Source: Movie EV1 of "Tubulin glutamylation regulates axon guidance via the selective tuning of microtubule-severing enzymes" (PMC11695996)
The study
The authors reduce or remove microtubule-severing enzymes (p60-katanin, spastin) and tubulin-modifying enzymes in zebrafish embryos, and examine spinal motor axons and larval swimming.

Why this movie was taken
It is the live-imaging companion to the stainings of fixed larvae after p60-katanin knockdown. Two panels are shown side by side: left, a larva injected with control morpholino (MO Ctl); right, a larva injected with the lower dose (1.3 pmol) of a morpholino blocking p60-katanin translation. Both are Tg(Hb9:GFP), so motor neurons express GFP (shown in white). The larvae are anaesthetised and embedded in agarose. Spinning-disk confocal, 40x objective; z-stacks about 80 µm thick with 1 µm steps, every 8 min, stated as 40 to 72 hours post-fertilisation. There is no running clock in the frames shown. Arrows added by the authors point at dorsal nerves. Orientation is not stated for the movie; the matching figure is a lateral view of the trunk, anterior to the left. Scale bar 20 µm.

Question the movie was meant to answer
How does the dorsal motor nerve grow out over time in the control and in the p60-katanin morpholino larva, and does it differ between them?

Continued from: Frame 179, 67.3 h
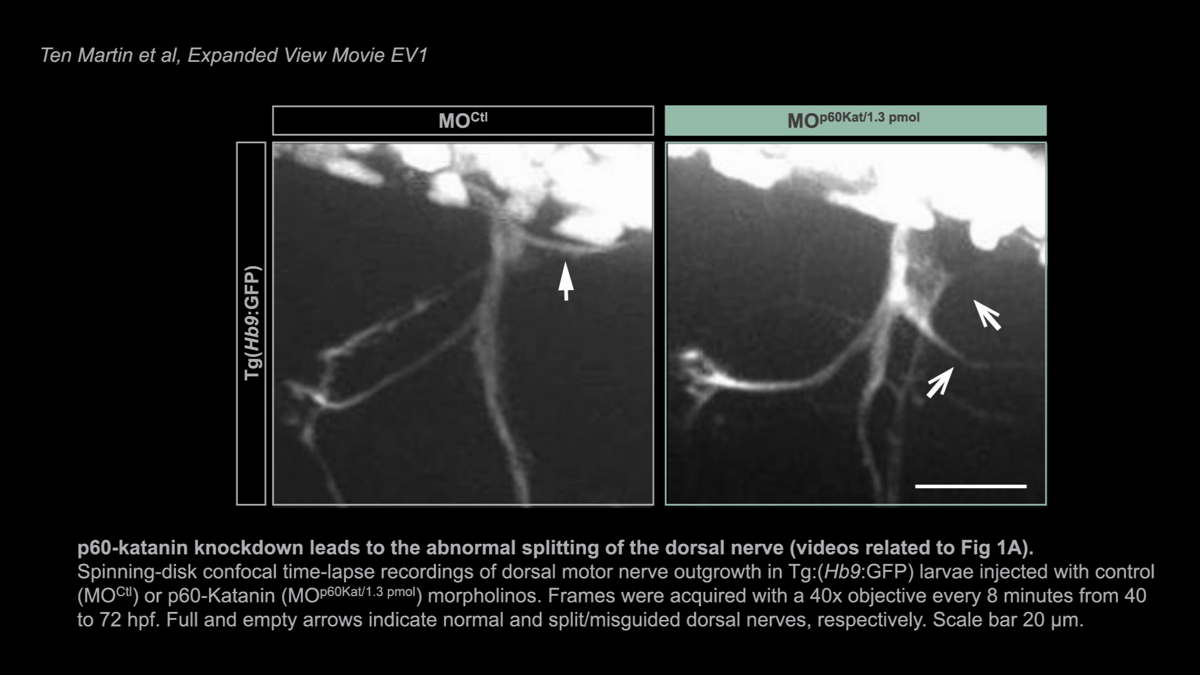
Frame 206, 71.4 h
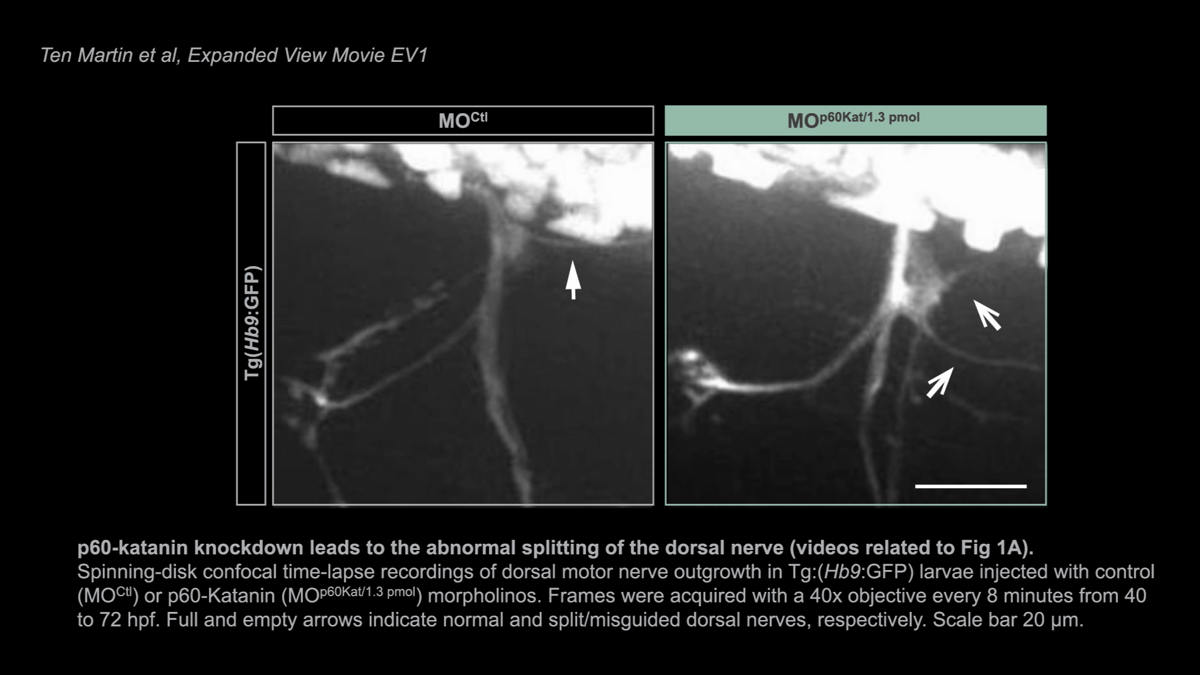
The control dorsal fascicle is now seen to have advanced along the cord, while the morphant's axons remain split. From 67.4–68.2 h the control nerve emerges beyond the bulge of cord that hid it and runs on out of view, at least 23 µm from its base. It had either grown unseen or arrived in this interval, so its tightening did not mean it had stopped. The arc near the root looks thinner and fainter by 71.4 h, perhaps from tighter bundling, a depth shift or bleaching. An oval body beside the root is distinct again, which favours a cell.

In the morphant, the slanting branch becomes a thin, smoothly curved fascicle running roughly parallel to the cord and out of view, at least 25 µm long. The shorter branch's loop fills into a triangular veil by about 69–70 h, then shrinks to a knobby patch with a fine process toward the cord, still probing without a clear advance. Knockdown therefore leaves elongation possible but not convergence on one path. Loss of the related severing enzyme spastin leaves this nerve thin or absent in zebrafish (PMC6141775), so dorsal axons may depend strongly on severing. Poor microtubule remodelling during steering is plausible, though this single pair of larvae cannot exclude faulty adhesion.

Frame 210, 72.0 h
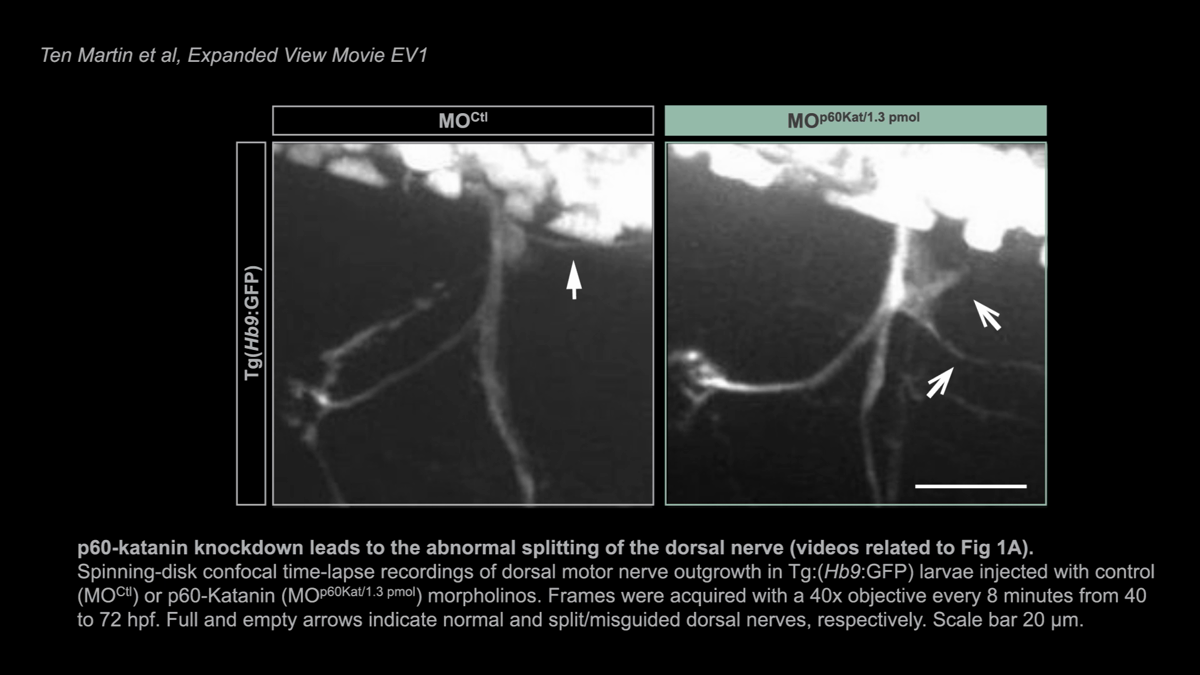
The recording ends with the morphant's dorsal axons still held on two routes, while the control axons keep one dorsal fascicle. In the morphant, the knobby patch reorganises by 72.0 h: its hazy middle clears and the fine process toward the cord becomes a thicker, pointed wedge, with little gain in reach. Probably axons or growth-cone membrane are gathering along that process, perhaps with microtubules entering it, so bundling within a branch still seems possible even though the two branches do not join.

The slanting fascicle carries a small swelling from 71.5 to 71.8 h, gone from that spot by 72.0 h, when a thickening lies nearer its base. A follower growth cone or a varicosity with passing cargo could do this, but GFP cannot tell them apart.

The control nerve barely changes, and the rounded body beside its root is again distinct from it. Knockdown here accompanies failure to converge, not failure to grow; whether steering or adhesion is at fault remains open.

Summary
Spinal motor axons leave the cord in a shared root, then separate toward different muscles. Growth cones choose each path, and followers thicken the tracts that persist. Both larvae already have a forked root at 40 h, but the morphant also carries a thin fascicle beside it.

In the control, a dorsal process is clear near the cord by 47.7 h. It collapses and regrows along the same line until about 52 h, then persists, reaches about 16 µm by 58.8 h, and tightens from a broad base into one smooth fascicle by 67.3 h, probably as followers join and adhere. By about 68 h it is seen running on along the cord, at least 23 µm from its base.

In the morphant, a thread probes toward the cord at 41–42.6 h and is lost. The near half of the parallel fascicle reshapes into a hazy axon front from 44.4 h, which becomes bright and spiky by 50.7 h. A process roughly parallel to the cord grows at 52.6 h and withdraws by 54.4 h, replaced by one slanting away, with a second toward the cord from about 55 h. The slanting branch retracts to a stub near 57 h, then regrows to at least 25 µm, while the other repeatedly reshapes and gains little reach. The two remain separate at 72.0 h. Reduced microtubule severing could impair steering, but microtubules were not imaged.

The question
The movie answers this clearly for these two larvae, and only partly for p60-katanin in general. The control dorsal nerve begins with unstable probing but always along one route beside the cord (48.0, 54.7, 67.3 h). The morphant's lasting axons emerge farther from the cord, take diverging routes and stay split (54.7, 67.3, 72.0 h). Their first marked process appears about eight nominal hours after the control's arrow, but unmarked probing began earlier, one segment cannot establish a delay, and each panel holds only about 110 distinct images advancing out of step, so times compared between panels are approximate. Both nerves extend over 20 µm, so the difference lies in route and convergence rather than an inability to grow. The movie cannot separate faulty steering from weak axon adhesion, nor exclude segment variation or off-target morpholino effects; replicates, rescue and mutants would address these.

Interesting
1. The morphant's parallel fascicle is present at 40.0 h, and its near half becomes the front from which both dorsal branches later grow. Axons may already be poorly bundled before they turn. Confidence is high for the early fascicle, moderate for the link, because the tissue is continuous but single axons are not resolved. Sparse labelling or photoconversion of single neurons, with katanin rescue, would test it.

2. An oval body sits beside the control root near the dorsal exit at 40–50 h and again at 69–72 h, and a dimmer one lies under the nerve's base from about 51 h. The morphant's axons loop around a dark rounded space at a similar place. A cell may guide or anchor axons there; glia from the cord do settle at zebrafish motor exits (PMC4181976). I am moderately confident that a cell is present, unsure of its identity or role. Nuclear and glial reporters, then laser ablation, would test this.

3. A control branch from the curved fascicle doubles back, nears the root by 56.4 h and appears to meet it by 60–62 h, then looks beaded and no longer clearly joined at 72.0 h. This could be pruning of a recurrent branch, or a depth shift. Confidence is high for the return, low for its loss. Single-axon membrane labelling with presynaptic and acetylcholine-receptor markers would distinguish these.

